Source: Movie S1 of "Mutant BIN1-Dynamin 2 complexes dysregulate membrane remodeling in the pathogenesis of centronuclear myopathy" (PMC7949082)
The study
The authors overexpress BIN1, a membrane-bending BAR domain protein, and dynamin 2, a GTPase, in C2C12 mouse myoblasts. From earlier work, BIN1 overexpression in these cells makes membranous tubule-like structures (TLS), used here as a model of muscle T-tubules. The study asks what dynamin 2 and disease-associated mutations do in this system.

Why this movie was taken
It is the BIN1-only condition, to be compared with a companion movie in which dynamin 2-RFP is also expressed. The cell expresses human BIN1-GFP, without added dynamin 2; its own dynamin 2 has not been removed. The single greyscale channel is BIN1-GFP; brighter means more BIN1-GFP, and the paper reports it concentrated on TLS. Live spinning disc confocal, 100x objective, 37 °C; three optical sections every 15 s (how they were combined is not stated). One panel; the printed clock runs from 00:00 to 30:00, read as min:s. No scale bar in the frames.

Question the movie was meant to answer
How do the BIN1-GFP-labelled tubule-like structures behave over time when BIN1 alone is overexpressed?

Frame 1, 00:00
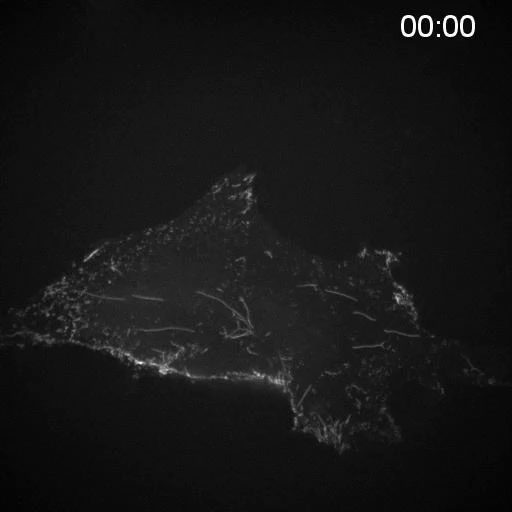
This C2C12 myoblast is holding part of its membrane as BIN1-coated tubules, the model's stand-in for T-tubules, the plasma-membrane invaginations that carry excitation into muscle fibres. From other work, BIN1 dimers use their curved N-BAR domain and inserted amphipathic helices to bend phosphoinositide-rich membrane and scaffold it into tubes, while BIN1's SH3 domain recruits dynamin 2, a GTPase that constricts and can cut membrane necks. Here BIN1 is in excess and only the cell's own dynamin 2 is present, so the movie asks whether such tubules persist, grow, move or break up when BIN1 dominates.

The cell already has tubules at the start. Several long, gently curved, mostly separate ones lie in the interior, many roughly along the cell's long axis, and a few converge on a shared point, which could be a branch or simply overlap. BIN1-GFP is also dense along parts of the cell margin, with short finger-like elements in one protrusion, and in many small puncta near the edges. The puncta may be short tubules, tubules seen end-on or endocytic structures. Much of the interior has only a faint haze, probably cytosolic or out-of-focus BIN1. One frame cannot show whether any tubule is stable, or still open to the surface.

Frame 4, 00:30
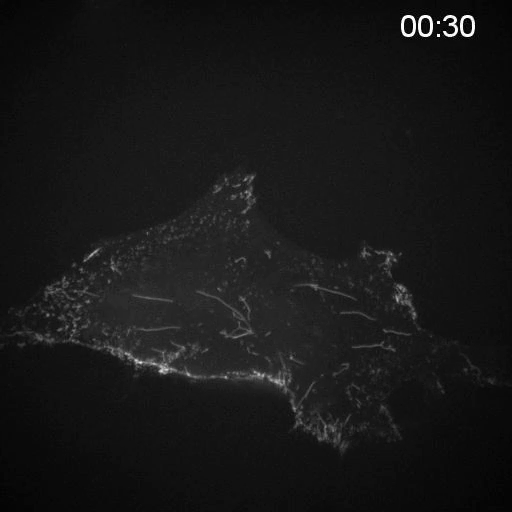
The BIN1-coated tubules are already remodelling from their ends: within 30 s some lengthen and others shorten, while the converging central group keeps nearly the same layout. One tubule in the right half of the cell extends toward the cell centre until it meets or overlaps its neighbour, closing the gap between them by 00:15; whether they fused is unresolved. The tubule just below it also lengthens inward. On the left, one tubule grows toward the centre, the one below it shortens from its inner end, and a third, beside the peripheral puncta, has mostly disappeared.

Growth along existing axes probably means membrane is pulled or pushed along cytoskeletal tracks, perhaps microtubules, with BIN1 coating the new length, though BIN1 spreading along an uncoated tubule would look similar. Shortening could be retraction, coat loss or tilting out of the sampled sections. No clear mid-tubule cut appears, so scission by endogenous dynamin 2 is not evident here.

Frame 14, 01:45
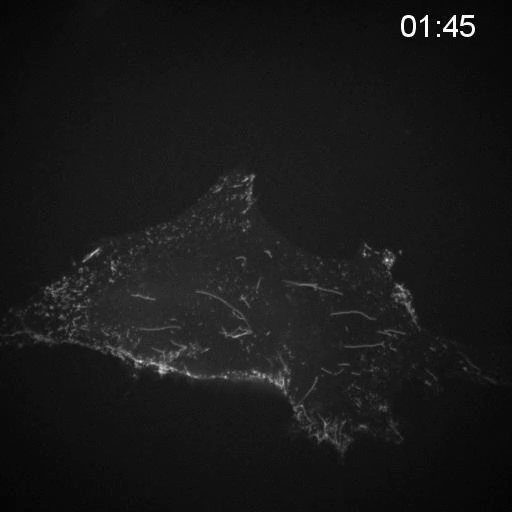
The tubule network is biased: on the right side of the cell, BIN1-coated tubules keep pushing inner ends toward the cell centre. One lengthens from that end while its outer end stays put. In the uppermost pair, the inner tip advances and the outer tip withdraws by a similar amount, but the bright overlap between them holds position. That argues against the pair simply sliding as one rigid rod; simultaneous growth and shortening of two overlapping tubules, or of opposite ends of one, fits better.

On the left, the upper tubule steadily loses about half its length from its inner end, while the one below barely changes. Gradual loss from one end favours retraction or progressive coat disassembly over abrupt scission. The central group's long arc persists, but its upright side branch shortens and separates from it. A cut by endogenous dynamin 2 is possible there, though withdrawal would look the same. BIN1 excess thus probably preserves tubules as a population without freezing their ends.

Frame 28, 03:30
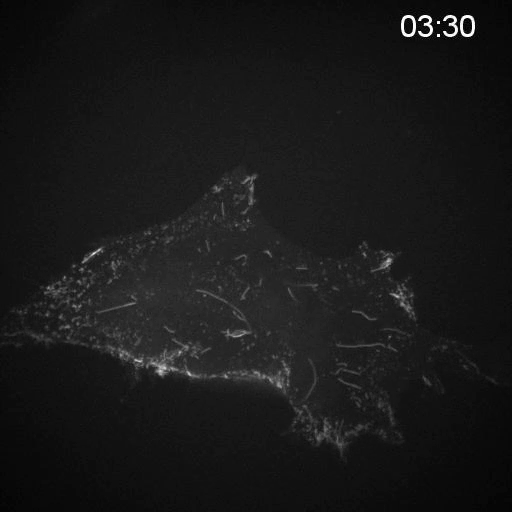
The BIN1-coated tubules are turning over individually, and their inner tips can switch between growth and shortening, so the inward bias I described earlier was not lasting. On the right, the tubule that had been extending inward reaches slightly further until about 02:15, then steadily loses roughly half its length from that tip while its outer end holds. Its lower neighbour grows inward until about 03:15, then has pulled back by 03:30. The uppermost pair dwindles to a short piece, with its outer part fading first.

Near the concave margin, a tubule lengthens inward and bends into an arc, which could mean growth along a curved track or buckling. On the left, both earlier tubules largely disappear, and a new one appears closer to the puncta between 02:45 and 03:15.

Such reversals would fit membrane coupled to dynamic microtubules, though BIN1 coat gain and loss is also possible. The central arc barely changes, so probably some tubules are better anchored. Progressive shortening still needs no scission.

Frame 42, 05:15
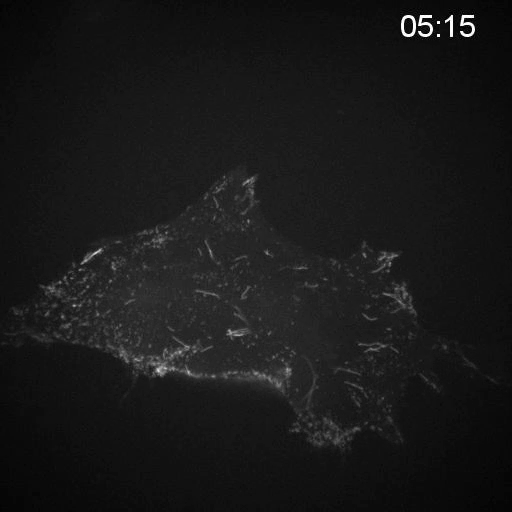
The BIN1-coated tubules keep turning over, and two of them now lose a stretch from the middle rather than an end. The newer left-hand tubule extends inward until 04:00, then by 04:15 shows a clear gap between two pieces that stay in line and later shrink. The long central arc, which I had guessed was well anchored, follows: its middle thins by 05:00 and is missing by 05:15, leaving an outer piece and an inner remnant. Such internal gaps are the best candidates so far for scission, possibly by the cell's own dynamin 2, although BIN1 is reported to inhibit dynamin 2's GTPase when it is in excess (PMC9181712). The broken ends barely recoil and the arc's middle dims first, so local coat loss or the middle leaving the sampled sections fits at least as well; dynamin is not imaged.

Elsewhere, loss runs from the tips, as in the long tubule on the right, which retracts steadily from its inner end. Meanwhile a short tubule below the upper protrusion lengthens, mostly before 04:15, then holds. The arc near the concave margin persists and appears forked at its marginal end, through branching or overlap. Excess BIN1 therefore supports continued tubule formation without protecting each one, while the dense BIN1 at the margin largely persists.

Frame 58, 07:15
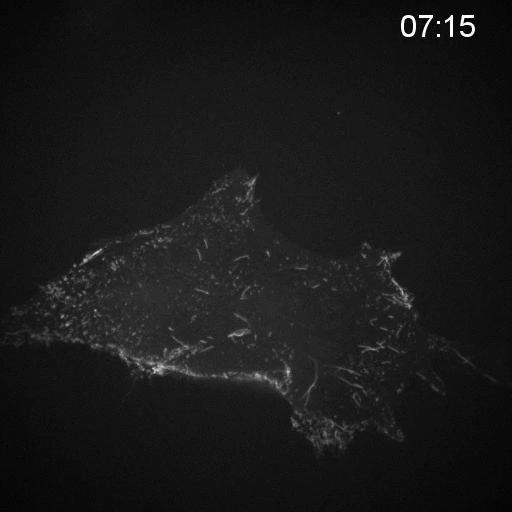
The BIN1-coated tubules keep exchanging length rather than settling. Between the concave margin and the right side of the cell, one tubule pushes a faint inner tip toward the persistent arc, starting by 05:30; the tip reaches or overlaps the arc around 06:30-06:45, then draws back slightly by 07:15. The tubule below it also lengthens. Meanwhile, two tubules farther inside lose length mainly between 05:30 and 06:15: one below the upper protrusion and one in the mid-interior. Growth and loss in the same minute suggest local control, perhaps by individual microtubules or membrane tension, rather than a cell-wide change in BIN1.

The arc survives but bends more sharply near its middle, and its marginal end stays forked from 05:15 through 07:15. A fork that lasts for minutes favours a true branch, or two tubules sharing one path, over chance overlap. No new abrupt internal gap is clear, so scission remains unproven.

At the right margin, BIN1 changes from a spray of short elements to an almost continuous band along the edge, building from about 06:15. Tubules may be aligning there, or the edge may be folding or retracting.

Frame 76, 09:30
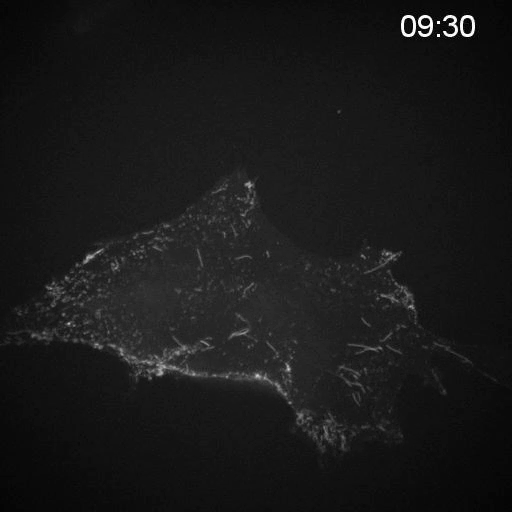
The BIN1 tubules can be dismantled very quickly even after minutes of persistence: the arc near the concave margin, intact and straighter at 07:30, is only a short forked stub at its marginal end one 15-s step later, and the stub is essentially gone by 09:00. The surviving outer piece suggests fast retraction toward a surface attachment, perhaps after its inner anchor released tension. Faint remnants on its former path at 07:45-08:00 leave rapid uncoating or a cut equally possible, as well as movement out of the sections. The neighbouring tubules stay visible, so a general focus change is less likely.

Formation continues elsewhere. A short tubule appears inside the concave margin around 08:15 and persists, a right-hand tubule lengthens inward, and another grows from the upper-right protrusion, mostly after 08:45. Yet the tubule that had been approaching the arc pulls its inner end back, again pointing to local control.

The right-margin band breaks into clusters and loop-like elements, so that alignment was temporary. The compact central pair barely changes.

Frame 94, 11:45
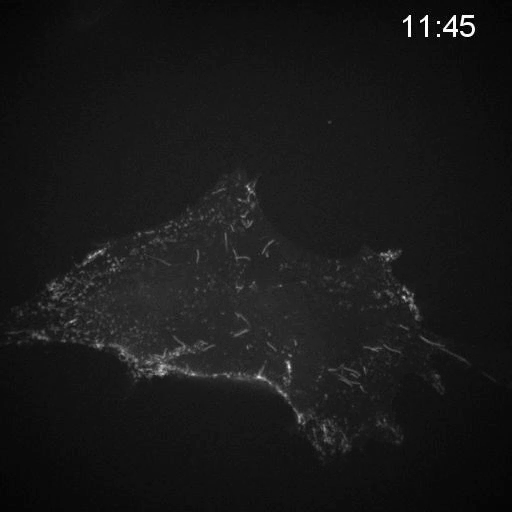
The BIN1-coated tubules keep cycling, and one now appears to arise directly from the cell surface. A short spike emerges from the BIN1-rich concave margin by about 10:30 and lengthens inward by 11:45, as expected if tubules invaginate from plasma membrane, though continuity with the outside is untested.

Inside, below the upper protrusion, two tubules lengthen, but one of them shortens again after about 11:15, while one beside the upper concave edge extends mainly between 10:15 and 11:15, then shortens by 11:45. The tubule that had grown from the upper-right protrusion withdraws toward it within about a minute, mostly before 10:30, and is gone by 11:00. The right-hand tubule also loses its inner end. These reversals fit tip-driven growth and retraction, probably on dynamic tracks, without requiring scission.

In the lower-right group, looped elements give way to more parallel tubules reaching inward, perhaps by cytoskeletal alignment. The central pair largely persists, so lifetimes differ within one cell despite shared BIN1 excess.

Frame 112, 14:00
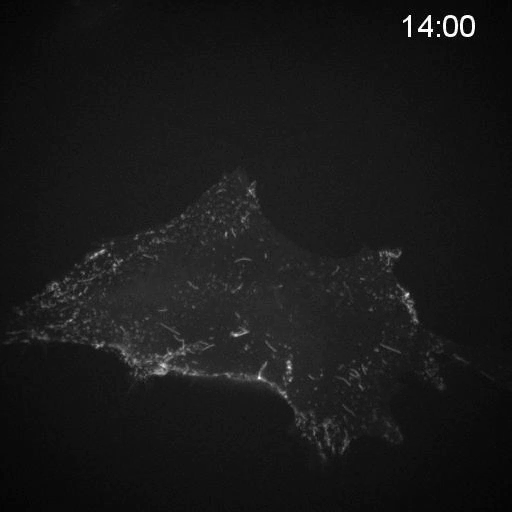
The BIN1 tubules continue to turn over, but the surface-linked spike on the concave margin is now the steadier kind: it lengthens modestly, mostly before 12:45, then holds, with a bright focus at its base. That fits a tubule anchored to BIN1-rich plasma membrane, though an open neck is unproven.

Interior tubules are more fleeting. Below the upper protrusion, two parallel tubules are longest around 13:15, then shrink to short pieces by 14:00. The bent tubule nearby loses one arm by 12:45 and keeps the other, while the one by the upper concave edge shortens away. A right-interior tubule appears around 12:45 and is gone by 14:00.

In the right-hand extension, the long element proves to be two overlapping tubules: a gap opens between them by 12:00, then the inner one shortens from its inner end and is essentially gone by 13:15, leaving outer remnants. Loss over more than a minute fits retraction or progressive uncoating better than one cut. The central pair brightens and collapses into a compact element, so its persistence did not mean rigidity. The lower-right parallel array also becomes shorter and more curved, probably from weakened cytoskeletal alignment.

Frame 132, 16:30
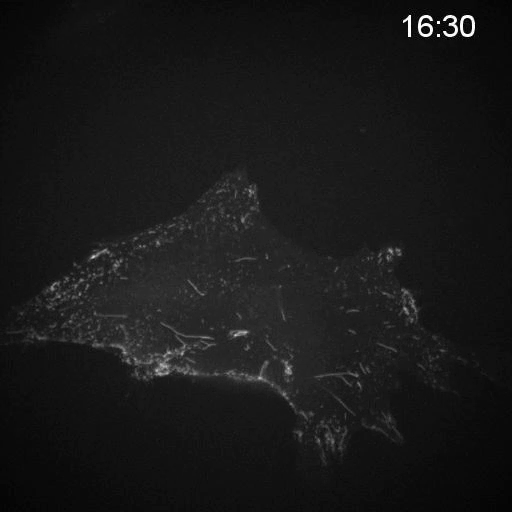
The cell has shifted toward net tubule formation: BIN1-coated tubules lengthen in several separate regions, so the shrinkage seen by 14:00 did not mean the system was running down. Near the lower-right protrusions, one tubule grows steadily inward from its outer end between 14:15 and 15:15, then largely holds, its inner part staying faint. That faintness could mean a thinner coat that lags behind membrane extension, or a tip leaving the sampled sections. Just above it, a long tubule appears toward the cell centre only after 16:00, by rapid extension, rapid coating of existing membrane or entry into focus.

On the left, the tubule above the BIN1-rich margin extends inward, mostly by 15:30, and another appears near the peripheral puncta by 16:30. A faint interior tubule emerges around 15:15 and persists. The surface-linked spike lengthens until about 15:30, then shortens as its bright base dims, so its anchorage was only relatively steady. The compact central pair opens into a loop, probably two tubules bowing apart, without a clear cut.

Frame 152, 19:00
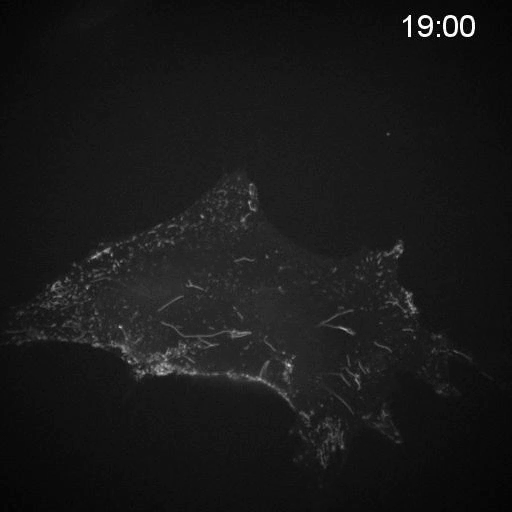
The BIN1-coated tubules are extending toward one another and making contacts, suggesting some are guided along converging tracks. On the right, two short tubules lengthen inward steadily from about 17:15, and their inner tips meet or overlap by 19:00, forming a V. Left of centre, a long tubule advances until it reaches the compact central loop by about 18:00, and the contact then holds. Shared microtubules could steer tips to common points, but fusion into one network is unresolved.

Loss can be much faster. The long tubule that appeared after 16:00 loses its inner half within 15 s, too fast to separate retraction from uncoating, a cut or movement out of the sections. The faint interior tubule I called persistent is largely gone by 17:45, so it was short-lived too. The left-hand tubule near the puncta also disappears, while a new one emerges closer to the centre by 18:30. The surface-linked spike holds its length, so proximity to BIN1-rich membrane may still favour longer lifetimes.

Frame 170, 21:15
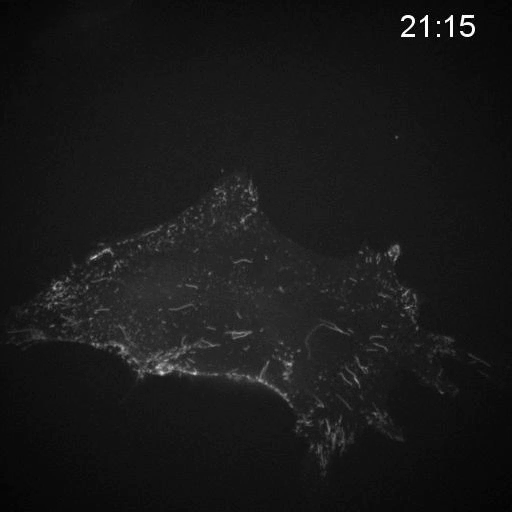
The BIN1-coated tubules do not stay joined where they meet, so the contacts I described were transient. In the right-hand V, the upper tubule withdraws outward by 19:15 and is well separated by 19:45, while the lower one keeps advancing past the meeting point. Such easy separation fits crossing or brief touching better than stable fusion.

The lower tubule then grows steadily, turning toward the concave margin and forming a hooked arc by 20:45. Its leading part is fainter than its outer part, consistent with BIN1 coating lagging behind extension, though a deeper tip would also look dim. A second, shorter and straighter strand lies along its outer part from about 20:00, so this is a branched tubule or two tubules sharing a path. A bend made during growth suggests a curved track, perhaps a microtubule.

Left of centre, the long tubule loses the stretch beside the central loop within 15 s, and the rest soon follows. A cut by endogenous dynamin 2 is possible, but uncoating or fast retraction fits equally. The loop itself and the surface-linked spike persist, while the long tubule above the lower-right protrusions shortens, mainly after 20:30.

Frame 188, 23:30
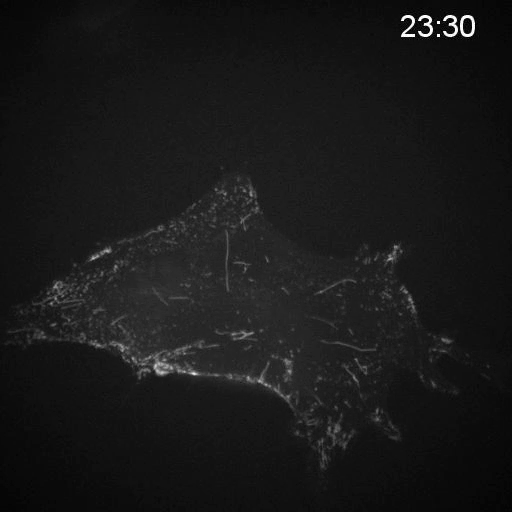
The BIN1-coated tubules are in a phase of directed growth. A tubule enters the interior from the upper protrusion by 21:30 and lengthens at a nearly constant rate into a long, nearly straight tube by 23:30. Such even, straight extension from a margin-facing end fits membrane drawn along a microtubule by motors or a growing tip, with BIN1 coating following closely; neither microtubules nor motors are imaged. Two more tubules on the right also lengthen inward, both clearly visible by 22:00, so growth occurs at separate sites.

Nearby, the two strands of the hooked structure go opposite ways. The hooked limb shortens after 21:45 and is gone by 22:15, while the straighter strand beside it, already present, extends steadily toward the cell centre until about 22:45. Opposite behaviour in strands that share an outer part suggests that each tip is controlled separately, perhaps on its own track. The structure later fades and its outer end is lost by 23:30, through retraction, uncoating, focus change or scission; losing the outer end argues against stable anchorage there.

The surface-linked spike persists, while the central loop becomes a looser, overlapping cluster.

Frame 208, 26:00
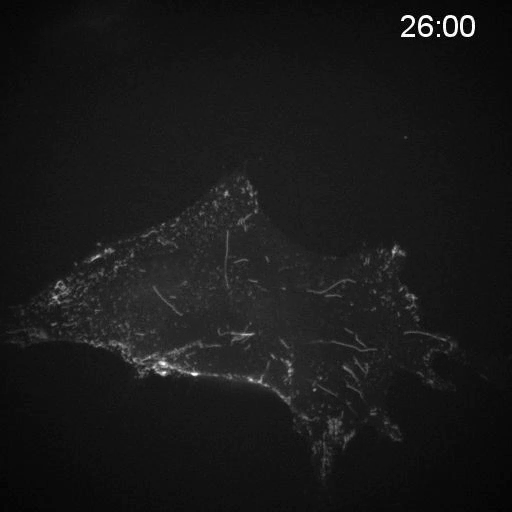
The BIN1-coated tubules keep growing and reversing at single tips. The long tubule from the upper protrusion lengthens fairly steadily until about 25:00, bowing slightly, then retracts to about its 23:30 length by 26:00 while its upper end stays put. A fixed end with a reversible tip fits anchorage at one end and a tip following a dynamic microtubule, though microtubules are not imaged; the reversal shows that straight growth was not a commitment to stability.

Other sites gain length independently. On the left, an oblique tubule roughly doubles, mostly by 24:45, while its horizontal neighbour disappears after 25:00. In the right-hand extension, a tubule grows inward, mainly between 24:15 and 25:00, then holds. Several short tubules also appear on the right, one near the lower protrusions by 25:30, so new ones still form late in the movie.

The central cluster persists, but the surface-linked spike becomes interrupted near its base: from about 24:15 a bright stub on the margin and a distal piece are separated by a dimmer stretch, which is close to background by 25:30. That could be a cut near the neck, local coat loss, or two overlapping tubules drawing apart; the distal piece stays in place, so its position does not depend on a continuous coat.

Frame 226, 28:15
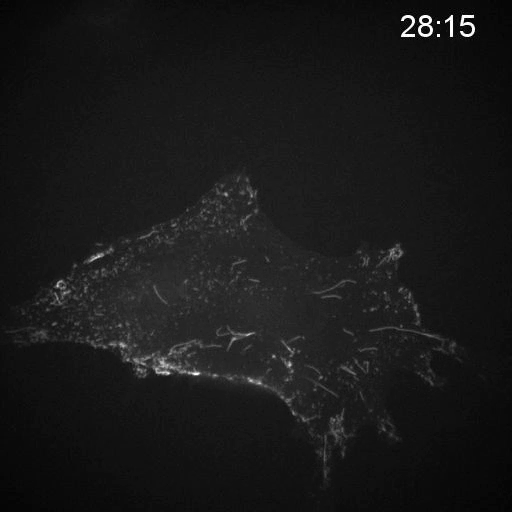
The BIN1-coated tubules show both of their modes here: growth over a minute or more, then loss that can be much faster. In the upper right interior, a wavy tubule keeps its outer end fixed and lengthens inward until about 27:15, holds while its newest part fades, then loses that whole stretch by 28:15, mostly in the last 15 s. A tubule farther below drops to a short outer piece between 28:00 and 28:15. A short tubule lying between the two does not change, so a general focus shift is unlikely; local coat loss or depolymerisation of individual microtubules fits better. The right-hand extension's tubule also keeps its inward growth, mostly made between 26:45 and 27:45.

The long tubule from the upper protrusion retracts to a stub at its upper end by 26:45 and is then lost, so its anchored end delayed loss only briefly. The left oblique tubule roughly halves. The spike's distal piece, already interrupted near its base, holds until about 27:45 and is only a faint remnant by 28:15, while the stub on the margin dims too, so even the longest-lasting margin tubule was temporary. The central cluster splays into a loop and fork. Scission by endogenous dynamin 2 remains possible but unproven.

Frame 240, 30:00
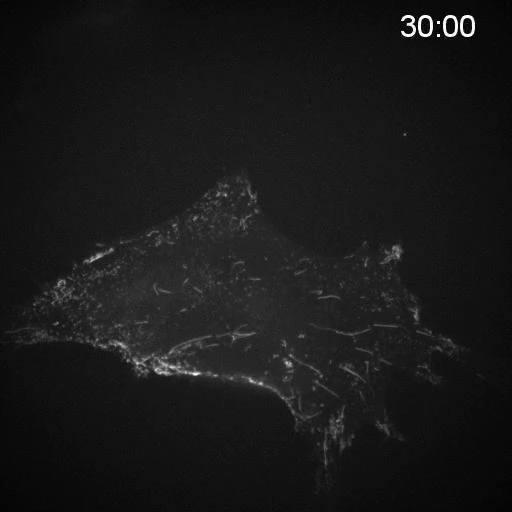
The BIN1-coated tubules end the movie still turning over, and one now extends and breaks up at once. In the right-hand extension, the long tubule's inner end meets or joins a short piece by 28:45, then advances steadily, with a faint leading part by 29:30. Behind it, a gap opens near the outer end by 29:00 and widens, and a second appears midway at 29:30 and is clear by 29:45. The pieces stay nearly aligned, without obvious recoil. Scission by endogenous dynamin 2 is plausible, but patchy uncoating along intact membrane or parts leaving focus fit too.

Elsewhere, the wavy tubule shortens from its inner end to a small outer piece by 28:45, then fades. A tubule from the BIN1-rich left margin extends in an arc and reaches the central cluster by about 29:15, although contact need not mean fusion. Another spans inward from a lower-right protrusion by 29:00, then is reduced to short pieces by 29:45.

Over 30 min, excess BIN1 thus maintains a tubule population whose members grow, reverse and disappear. The companion movie can test whether added dynamin 2 shifts that balance.

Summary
This C2C12 myoblast, overexpressing BIN1-GFP, keeps a changing population of BIN1-coated tubules. From other work, BIN1's N-BAR domain bends and scaffolds membrane into tubes, and its SH3 domain recruits dynamin 2. At 00:00 several long tubules already lie in the interior, and BIN1 is dense at the margin. Tubules then lengthen mostly from inward-pointing tips, reverse and disappear independently. A left-hand tubule splits at 04:15, the central arc develops a gap at 05:15, and most of the arc near the concave margin is lost between 07:30 and 07:45. Interior tubule length falls to roughly a quarter or less of its early level by about 13-14 min and largely recovers by 25-28 min, while puncta and margin stay in focus. A spike linked to the BIN1-rich margin arises by about 10:30, becomes interrupted near its base from about 24:15 and is almost gone by 28:15. A hooked limb forms by 20:45 and is gone by 22:15, while the straighter strand beside it extends. At 30:00 long tubules are again present, including an aligned, interrupted series toward the right-hand extension. Turnover thus continues with a deep but reversible dip, probably helped by cytoskeletal tracks, which were not imaged.

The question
With BIN1 alone overexpressed, the labelled tubules are dynamic: they form, extend, bend, meet or overlap, shorten and vanish over seconds to minutes, while the population fluctuates but persists for 30 min. The movie answers this clearly for one cell. The changed layouts at 00:00, 05:15, 14:00, 21:15 and 30:00 show turnover, and 21:30-26:00 shows one tubule growing and then retracting. The mechanism of loss is only partly answered: the gaps at 04:15, 05:15, 24:15-25:30 and 29:00-29:45 could be scission by endogenous dynamin 2, uncoating or movement out of the sections. Scission should not be the default reading, because BIN1 is reported to inhibit dynamin 2's GTPase and dynamin 2 to stabilise such tubules (PMC9181712). In the companion movie with added dynamin 2, thicker, more connected BIN1 structures keep their layout far better from minute to minute, which agrees with stabilisation, but one field each cannot establish cause. This movie cannot show whether tubules remain open to the surface.

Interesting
1. Some leading parts are fainter than the rest (20:45-21:15, 27:30, 29:45). BIN1 coating may lag behind membrane extension, so it may stabilise tubes that another force pulls. Confidence is low to moderate, because deeper tips would also dim. Image BIN1-GFP with a membrane marker in fast, full-depth stacks.

2. Tubules grow along straight or curved paths, and tips reverse while the other end holds (23:30-26:00). Strands sharing an outer part can move oppositely (21:45-22:45). Microtubules and motors could guide them; actin polymerisation is reported to antagonise BIN1 tubules in C2C12 cells (PMC9181712). Confidence is moderate for guidance and low for microtubules specifically. Co-image tubulin and EB3, then add nocodazole or a motor inhibitor; test actin separately.

3. Lifetimes differ within one cell: the central cluster remains in changing forms throughout, while nearby tubules vanish. Local lipids, attachments or tubule contacts could protect it. Confidence is high for the difference and low for its cause. Track many cells with a PI(4,5)P2 probe, and use an extracellular dye or quencher to test surface connection.

